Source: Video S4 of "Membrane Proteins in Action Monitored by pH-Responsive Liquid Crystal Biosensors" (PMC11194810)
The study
The authors test whether a pH-responsive liquid crystal (LC) film can report the activity of a membrane protein. The protein is bacteriorhodopsin, a light-driven proton pump, used as purple membranes: flat native patches of lipid and crystalline protein, found in archaea such as Halobacterium salinarum. No living cells are present.

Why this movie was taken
It tests a simplified sensor, UV-treated 5CB liquid crystal without added acid dopant, held in a copper TEM grid on silane-coated glass under buffer. Purple membranes (5 µg/mL) were added in pH 6.3 buffer (10-times diluted PBS, 150 mM KCl) and settle onto the film. Single panel, transmission polarized light microscopy with crossed polarizers, no fluorescent label. Colour and brightness report LC alignment and film thickness: this sensor is bright and coloured at low pH and dark at high pH, switching between pH 7 and 7.7. The lamp is at 20% power (about 0.4 mW/cm²) for 20 min, 3 frames per minute. Scale bar 25 µm.

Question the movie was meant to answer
Does the appearance of the film change during low-intensity illumination with purple membranes present, and if so where, when and how?

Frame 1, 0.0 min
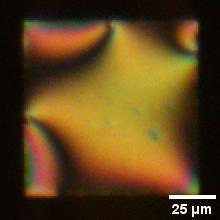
The working part of this system is bacteriorhodopsin, packed as a two-dimensional crystal in purple membrane patches. A photon isomerises its retinal, and each photocycle releases a proton at the extracellular face and takes one up at the cytoplasmic face. A free, open sheet encloses no compartment, so the two sides should cancel in the buffer. A patch lying on the liquid crystal could hold a pH difference in the thin cleft beneath it, with the sign set by its orientation. The 5CB senses that interface: UV treatment probably leaves acidic, surfactant-like products that, once deprotonated, stand the molecules upright and turn the film dark. The test is whether dim light drives enough pumping to show. Starting at pH 6.3, darkening would require protons to be removed from the interface, by patches with their cytoplasmic face toward the film; the opposite orientation would only acidify it further.

The film now reads as low pH: most of the grid square is bright, so its molecules lie tilted or flat at the buffer interface. The dark curved bands are probably brushes where alignment parallels a polarizer, not alkaline zones. A few small spots, the clearest about 5 µm across, could be settled membrane aggregates, but without a label their identity and any pumping remain unproven.

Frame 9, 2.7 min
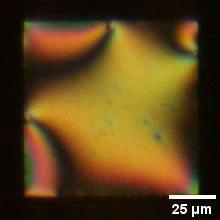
The 5CB begins a slow film-wide change, although it keeps its brushes and overall brightness. The interference colour of the central film moves slightly down the colour order, so retardation is falling: the molecules stand slightly more upright, or the film is thinning. Rising pH would push the same way, but the step is far short of the dark switch, and it also occurs away from visible bodies. Any pumping is probably slow. From its known absorption, I estimate that each bacteriorhodopsin is excited productively at most once every several seconds at this intensity, although its photocycle takes only about 10 ms. Phosphate and exchange with the bulk would blunt any shift.

The membrane bodies move unequally. The nearest neighbour of the largest spot travels about 6 µm toward it, cutting their separation from about 16 to 10 µm, while the largest moves only about 1 µm and another barely shifts. This suggests separate bodies mobile on or near the fluid interface, perhaps attracting one another, and fits settling membrane aggregates. A few fainter ones become visible, though sharper focus could contribute. None has spread into a dark domain.

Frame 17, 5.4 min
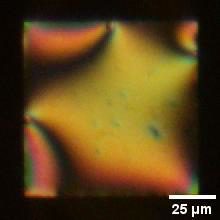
The membrane bodies on the film are aggregating, while the 5CB goes on losing retardation slowly without darkening. The largest spot and its nearest neighbour close their last 10 µm in about a minute, faster as they near each other, which suggests attraction. By 3.7 min they form a single elongated spot lying along the line that joined them, and it stays elongated afterwards. Two fluid droplets would probably round up, so stacked or stuck membrane sheets seem more likely, though the alignment of the surrounding liquid crystal could also stretch the spot's outline. Its enlargement is explained largely by this merger and need not mean that an alkaline zone is spreading.

Several fainter spots drift 2 to 4 µm, mostly toward the middle of the square, while one small speck stays put and may lie on the glass or in the optics. Flow could carry the bodies, or distortion of the 5CB could draw them together. Each spot shows locally lower retardation than the film around it, but lipid contact could cause that without pumping: phospholipid adsorbing to 5CB films in similar grids makes dark, upright domains (PMC13143827).

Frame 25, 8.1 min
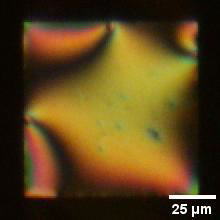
The purple membrane bodies appear to be gathering slowly, and the 5CB continues its gradual loss of retardation at much the same pace, with its brushes and brightness unchanged. Four fainter spots drift about 1 to 2 µm inward from different sides, while the merged aggregate shifts by only about 1 µm and stays elongated, which again favours stuck sheets over fluid droplets. No further merger is visible.

This slow movement hints that the bodies are held at the interface: I estimate that micrometre-sized particles free in water would wander several micrometres in this time, whereas the more viscous 5CB would slow them to roughly what is seen. The convergence could come from dense membranes sliding into a sagging film centre, weak flow, or elastic attraction through the 5CB.

Protons should cross a thin cleft within seconds, so pumping under a settled patch should reach its local balance long before eight minutes. A steady change over minutes, without a lag, would more likely reflect gradual membrane arrival, slow reordering of the interface or thinning of the film. The film alone cannot separate these.

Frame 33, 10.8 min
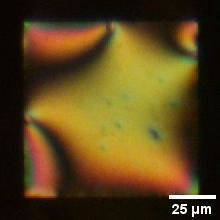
The membrane bodies have nearly stopped moving, while the 5CB keeps losing retardation slowly and still reads as bright. The merged aggregate stays put and elongated, and most smaller bodies shift by 1 µm or less. One near the side brush drifts slightly outward, which weakens my idea of continuing convergence. A new faint body becomes visible about 13 µm from it after about 10 min, perhaps from closer contact with the interface or a focus change.

The colour shift spans the bright film and no dark halo grows around any body, so the shift does not spread from the visible aggregates. A camera drift is unlikely: the bright central film and the thicker film near a corner change colour in opposite ways, as one fall in retardation predicts. Membrane patches too small to see could act across the whole film, by pumping or by adding lipid, but thinning needs neither. By my estimate each bacteriorhodopsin could have cycled up to about 100 times, enough to exhaust the buffering in a sealed, nanometre-thin cleft. The lack of a full local switch therefore suggests leakage at patch edges, mixed orientations or patches facing the acidifying way.

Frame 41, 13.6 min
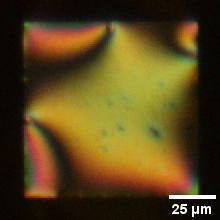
The purple membrane bodies are still settling or rearranging on the film, and the 5CB continues its slow film-wide loss of retardation, with its brushes in place and no switch to the dark state. Several smaller bodies drift about 1 to 3 µm, mostly toward the side where the merged aggregate lies, while the aggregate hardly moves. The partial stop I described at 10.8 min was therefore temporary. Because much of this drift shares one direction, weak flow explains it at least as well as elastic attraction, and nothing merges.

Two or three faint bodies gradually stand out more clearly, probably through closer contact that disturbs the 5CB more. Slow refocusing could contribute, because even a stationary speck gains contrast. One smaller body now looks elongated roughly parallel to the aggregate without a visible merger. This suggests that the liquid crystal's orientation helps shape both outlines, and weakens elongation as evidence for stuck sheets. The disturbances remain micrometres wide, so they fit contact better than spreading alkalinity.

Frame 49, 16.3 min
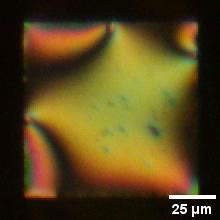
Two purple membrane bodies beside the side brush are now drawing together, while the bright 5CB continues to lose retardation after 16 minutes of light. Their separation falls from about 12 to 5 µm, with the farther body doing most of the travelling, and the closing speed rises from about 2 to 4 or 5 µm per minute as they near each other. They have not clearly merged.

Uniform flow would carry neighbours together, whereas a mutual, accelerating approach suggests attraction, as in the first merger. The bodies probably distort the surrounding 5CB and lower its elastic energy by sharing that distortion, although deformation of the interface could act similarly. The approach runs roughly along the merged aggregate's long axis, so the local director may guide it.

Two faint bodies elsewhere drift about 3 to 5 µm, but the aggregate and most others move 1 µm or less. No dark domain spreads from the closing pair, so bringing membrane together has not produced a detectable alkaline zone there; the film-wide colour shift proceeds away from it as well.

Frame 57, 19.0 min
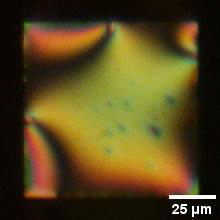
The two purple membrane bodies beside the side brush have joined, completing the approach seen at 16.3 min, while the 5CB continues its slow loss of retardation. They become one spot within about 20 seconds, far faster than the usual drift, which supports short-range attraction. The merged spot is darker than either partner and remains elongated, nearly parallel to the older aggregate. This fits linking along the local director, as particles do in some other nematics (PMC7391704), though stuck sheets could look similar.

Several smaller bodies drift about 1 to 3 µm, mostly toward the older aggregate's side, while that aggregate shifts by 1 µm or less. Weak flow may therefore act alongside attraction.

The new spot is deeper but not spreading, so overlapping contact disturbances explain it without alkalinity. Across the bright film the change remains steady and gradual. Pumping by many small, unseen patches could contribute to it, but so could adsorbed lipid or thinning, so the film shows neither that the protein is working nor that it is inactive.

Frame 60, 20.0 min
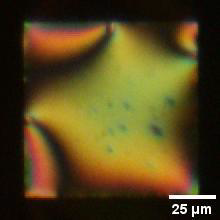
The purple membranes end the 20-minute run on a 5CB film that has shifted but not switched. The film is still bright and its brushes are in place, and the slow fall in retardation has carried on to the end without a plateau. No dark domain spreads from any body. The pair that joined beside the side brush remains one spot, so its union outlasts the approach, as expected if the sheets stick or the shared 5CB distortion holds them.

The other bodies shift by only about 1 to 2 µm and in different directions, which fits slow wandering or local attraction better than a common flow over this last minute. None merges.

Over the whole run, membrane settles, drifts and pairs, with local realignment at contact sites, while the wider film loses by rough estimate 5 to 10% of its retardation at a nearly constant rate. That is the direction of rising pH, so weak net proton removal from the interface is possible, but lipid adsorption, thinning or slight warming could do the same. Acidification would go unseen, because the film already reads low pH. Dark and membrane-free runs would be needed to separate these.

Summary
Bacteriorhodopsin in purple membranes pumps protons when lit. An open sheet encloses no compartment, so only a leak-limited cleft beneath a settled, oriented patch could plausibly hold a pH difference for the 5CB to sense. At 0.0 min the film reads low pH, with three or four spots, probably membrane aggregates. The largest draws in a neighbour from about 16 µm away and joins it by 3.7 min. Two bodies beside the side brush close from about 12 to 5 µm between 13.6 and 16.3 min and join within the next 20 seconds. By 20.0 min about nine mobile spots are visible, several of them darker.

Meanwhile the whole bright film slowly changes its interference colour, steadily from the first frames and without a lag or plateau. Its colour order toward the thick edges shows a modest fall in retardation, by rough estimate 5 to 10%: slightly more upright molecules or a thinner film. Overall brightness changes by less than about 1%, and the film never switches to its dark, high-pH state. A weak net pH rise is possible but not proven, and acidification would not show.

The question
Yes, the appearance changes, but without the full bright-to-dark switch. Locally, spots become more numerous and most smaller ones deepen through 5.4, 10.8, 16.3 and 20.0 min, mainly in the central and neighbouring bright film. Across the film, the colour shifts at a nearly constant rate, slight at 5.4 min and clear by 16.3 and 20.0 min, while the brushes stay in place.

The movie answers where, when and how clearly, but the cause only partly. Both changes go in the direction expected for rising pH, yet lipid contact, thinning, slight warming or slow drift could produce them. Without dark and membrane-free controls, neither can be assigned to proton pumping.

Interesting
1. The bright film loses retardation even away from visible spots. This could mean weak alkalinisation, perhaps by patches too small to see, adsorbed membrane lipid, or 5CB loss. I am confident of the shift, not its cause. In the companion movie with five times more light, a rough comparison shows the shift less than about twice as fast. That argues against pumping limited only by photons, although the sensor need not respond in proportion. Measure retardance and thickness in the dark, without membranes, and with stronger buffer.

2. Spots deepen without spreading, and their colours suggest locally lower retardation. In the companion movie with more membrane, spots multiply and run ahead of the film in the same colour order. Membrane contact or a confined alkaline cleft could stand the 5CB more upright; phospholipid alone does so on similar films (PMC13143827). I favour contact, with moderate confidence, because spots exist from the first frame. Compare active with bleached or pump-deficient bacteriorhodopsin, add a protonophore, and cycle the light. A reversible light-dependent change that needs active protein would support pumping.

3. Both mergers follow an accelerating approach, and both joined spots are elongated in similar directions. The 5CB may attract and align membranes elastically, possibly affecting how patches stack. The joining is clear; the mechanism is a guess. Track labelled membranes on nematic and heated, isotropic 5CB, allowing for the viscosity change.

